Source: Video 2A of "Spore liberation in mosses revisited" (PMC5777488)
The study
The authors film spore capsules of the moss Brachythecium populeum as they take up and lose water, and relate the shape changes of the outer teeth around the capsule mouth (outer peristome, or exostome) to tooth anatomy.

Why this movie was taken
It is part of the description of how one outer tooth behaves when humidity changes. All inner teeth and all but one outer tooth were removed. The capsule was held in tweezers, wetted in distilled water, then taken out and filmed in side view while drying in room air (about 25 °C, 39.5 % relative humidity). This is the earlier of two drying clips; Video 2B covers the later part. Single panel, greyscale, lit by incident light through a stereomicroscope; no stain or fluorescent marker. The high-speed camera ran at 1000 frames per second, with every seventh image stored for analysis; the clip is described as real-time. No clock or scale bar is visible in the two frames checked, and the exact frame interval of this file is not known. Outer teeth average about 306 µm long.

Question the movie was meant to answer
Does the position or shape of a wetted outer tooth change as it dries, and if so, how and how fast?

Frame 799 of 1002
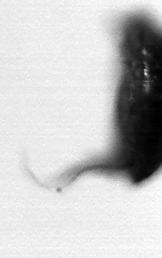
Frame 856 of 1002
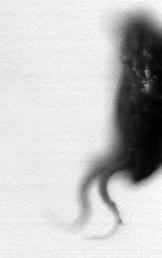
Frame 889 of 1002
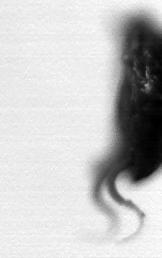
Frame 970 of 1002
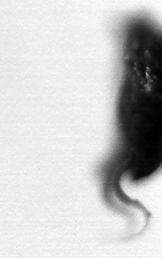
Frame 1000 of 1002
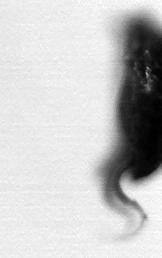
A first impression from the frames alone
Drying bend overshoots and then reverses at constant room humidity. Seen: the sharp strand stands still after its backward swing, then its distal part and dark speck move back while the basal arch hardly changes. Room humidity is nominally constant, so position does not simply follow ambient humidity. Inference: layers drying at different rates would give a transient overshoot, with the slower layer cancelling part of the first bend. A tooth could then make two strokes in one drying event. The distal part reversing first fits thinner walls equilibrating sooner. My notes report that the later clip continues the return.

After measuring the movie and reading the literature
Drying moss tooth flicks out, then returns
As a wet moss tooth dries in steady room air it swings out too far, pauses, and then swings back, which the paper itself already films, times, plots and explains by its two layers drying at different speeds.

A moss capsule is closed by teeth that move as they gain or lose water. In this clip one wetted outer tooth breaks free of a water film, swings outward past the rim into an S, stops, and begins to come back. The first reader asked whether this reversal is real and whether drying overshoots.

The tests that would settle the cause (slow against sudden humidity steps, a second camera, strain in each layer) cannot be run on these files. The cause is therefore inferred.

The reversal is real in 1 of 1 tooth. The dark speck stands still within 0.6 px over frames 921-965, then moves back 4.4 px, while the capsule stays within 0.04 px. The arch moves about 0.2 px, the bump 2.2 and the speck 4.0. Whether the distal part truly turns first is less sure. With block means, headings along the arch open by 1-2 degrees and by 4 and 14 degrees at the last two traced points, but the large value sits on the flank of the bump. The second strand overlaps the first at the arch, though a bright gap persists distally, so contact is a minor rival.

The return continues. In Video 2B the speck goes a further 67 px and the arch opens as well; this is the same tooth and already returning, so it is not an independent overshoot. In Video 3B one intact ring spreads and returns, span 186, 278, then 192 px. One wetted tooth shows the mirror image.

A transient is favoured because in the paper's Fig. 5 none of 11 humidity levels, each held 24 h, has the flicked-out S; one tooth is shown. Return of teeth at many azimuths argues against mere twist. Which layer leads is open: the authors need a faster outer layer, but isolated inner layers shrink faster at first, and isolated outer layers are curved even in water.

None of this is new. The paper (PMC5777488) names the strokes D-I and D-II, times them at 13.65 s and 20.65 s, plots the steps, prints the 1.36 s pause and explains the return by slower shrinking of the inner layer with a tip-to-base gradient. It credits unequal layer speed to Steinbrinck and Ingold. Only the possible distal-before-basal order is unstated, and the gradient would predict it. The finding is correct but is a main result of the source.

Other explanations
1. Equilibrium response that is non-monotonic in water content: about 10 %. For: Fig. 5 uses roughly 10 % steps, rising from dry only, one tooth shown. Against: no S at 11 of 11 levels; movement continues at nominally constant 39.5 % RH.
2. Rotation or twist about the tooth axis in projection: about 5 % as main cause. For: single view, two strands on different courses. Against: in 3B teeth at many azimuths spread and return. Not excluded for the 4 px step in 2A alone.
3. Contact or adhesion between the two strands: about 7 % as a contributor to the onset at 967-985. For: they merge in projection at the arch (row 190 gap contrast 86 at frame 881, 14.5 at 961, 0 at 991). Against: distally a bright gap is still seen at 991 (26-42 grey levels at rows 208-218), and the return goes on through 2B.
4. Drift, focus or splicing: under 2 %.
5. Capsule rim tilt: under 3 %; mouth corner fixed.

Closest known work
Nearest: PMC5777488 itself (opened, read up to the reference list): same movement, same movie, same explanation. What is left as new is only the possible order, distal before basal, at the start of D-II, which its tip-to-base gradient would predict. It credits Steinbrinck 1897, Lazarenko 1957 and Ingold 1959 (not opened) with similar movements and unequal layer velocity. PMC6303758 (opened, passages): humidity thresholds of peristome movement; no reversal found in passages read. PMC10656297 (opened, passages): telescopic movement in Regmatodon, tip straightens on triggering without vibration; different type. PMC11282784 (opened, passages): exostome layers and microfibrils in three species; dry and wet end states. PMC10379676 (opened, passages): transient bending of hydrogel bilayers; engineered analogue only.

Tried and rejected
Drift: rejected. Duplicates or splices: none; large changes at 241-249 are release from the water film. First mask measure of tooth spread in 3B jumped erratically and was replaced by the span in a check. A check headings beyond the traced edge (42-48 px) were clamped to its end and are not used; its 15 degrees at 36 px was retested in a check and found local to the bump. Joining 2A and 2B by mouth-corner alignment failed. Absolute timing not used, as the file's frame interval is unknown; about 21 ms per frame (inference) would make the tracked pause match the paper's 1.36 s.

